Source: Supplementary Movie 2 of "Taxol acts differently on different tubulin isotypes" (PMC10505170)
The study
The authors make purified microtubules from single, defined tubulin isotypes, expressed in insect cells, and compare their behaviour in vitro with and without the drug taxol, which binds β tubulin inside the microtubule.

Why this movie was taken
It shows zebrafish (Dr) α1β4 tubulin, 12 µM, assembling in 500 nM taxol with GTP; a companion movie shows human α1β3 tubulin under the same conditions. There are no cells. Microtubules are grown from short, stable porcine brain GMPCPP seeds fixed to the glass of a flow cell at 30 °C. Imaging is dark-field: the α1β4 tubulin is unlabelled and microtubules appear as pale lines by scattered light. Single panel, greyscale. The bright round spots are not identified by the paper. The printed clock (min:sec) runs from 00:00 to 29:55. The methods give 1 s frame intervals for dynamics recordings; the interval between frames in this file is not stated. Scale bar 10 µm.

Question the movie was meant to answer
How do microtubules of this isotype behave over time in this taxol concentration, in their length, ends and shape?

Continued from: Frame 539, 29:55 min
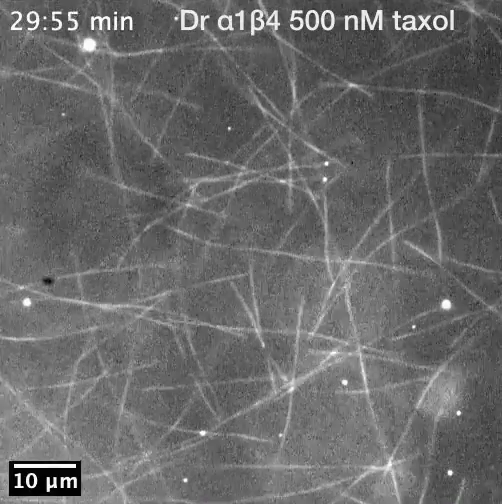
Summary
Microtubules of α1β4 tubulin in 500 nM taxol grew for the whole recording without a confirmed catastrophe, and, as they grew, they became kinked. Tubulin dimers added at both ends, usually faster at one, probably the plus end. At 00:00 most microtubules were about 5–12 µm long and nearly straight. The gently sloping one near the centre went from about 12.5 µm to roughly 25 µm by 07:33, 38 µm by 18:21 and over 40 µm by 29:55. Fast ends averaged about 1.3 µm/min over the first four minutes and mostly about 0.6–1.3 µm/min afterwards; slow ends fell from about 0.3–0.6 to 0.1–0.3 µm/min. Growth slowed but did not stop.

Extensions swung and crossed within seconds, as free stiff tubes do, but several also held a bend in one place and to one side. The microtubule below the centre kept a turn of about 15° from 06:47 to about 20:00, then largely straightened. One of the paired oblique microtubules kept about 15° to the end, the lower-right oblique one roughly 10°. Apparent losses (00:40, 16:41, 20:07) were extensions leaving and re-entering focus, and the forks were crossings. Taxol probably supplies the stability by holding GDP lattices together, as it does for brain tubulin.

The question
The movie answers it for length and, with its companions, for shape. For length, α1β4 microtubules keep growing in 500 nM taxol, more slowly with time (compare 00:00, 09:53, 18:21 and 29:55). For ends, growth is one-sided, and I saw no catastrophe, curling or splaying that held up; small frays or brief shrinkage on faint tips could have been missed.

For shape, kinks develop. Between crossings, the median bow of a 5–10 µm stretch rises from about 1.1% of its length at the start to about 1.6–2.6% from 02:10 onward. In the companion movie of human α1β3 in the same taxol, it stays at about 0.7–1.0% throughout, although those microtubules also become long and crowded, and most I followed stay within about 3° of straight. In a third movie, kinked α1β4 microtubules fall from about 1.4–2.1% to 0.7–0.8% once taxol is washed out with free tubulin. Kinking therefore depends on both the isotype and the drug. Length, crowding and ordinary thermal motion do not explain it, although flow during the wash might also have freed surface contacts. I cannot assign the growth rate or stability to taxol without a drug-free recording.

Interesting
First, how does a drug that holds microtubules together bend them? In other work taxol increases the spacing of the lattice (PMC11471893). Here there is only one taxol for about 24 tubulins in total, so binding may be patchy; an expanded patch on one side of a tube would bend it, and an isotype that expands less would stay straight. That is my guess. A rival is a lattice defect: GMPCPP seeds have mostly 14 protofilaments, and extending them in taxol can produce a mismatch and a stable defect (PMC8713758), though both isotypes were grown on such seeds. Confidence in the kinks is high, in the mechanism low. Labelled taxol, to see whether it is concentrated at kinks, and saturating taxol, which should even out patchy binding, would test it.

Second, the bend below the centre relaxed after about 20 minutes with taxol still present. Taxol might redistribute along the lattice, or a surface contact might release; one case cannot tell. Counting how long kinks last on passivated glass would help.

Third, some extensions swing unusually far: the short microtubule near the lower right edge moves its tip by 2–3 µm (07:47, 18:41), more than a tube of millimetre persistence length should. Published rigidities of taxol microtubules span two orders of magnitude (PMC8287809), so the lattice could be soft, but the seed could act as a hinge or flow could push it. Labelled seeds and no flow would distinguish these.

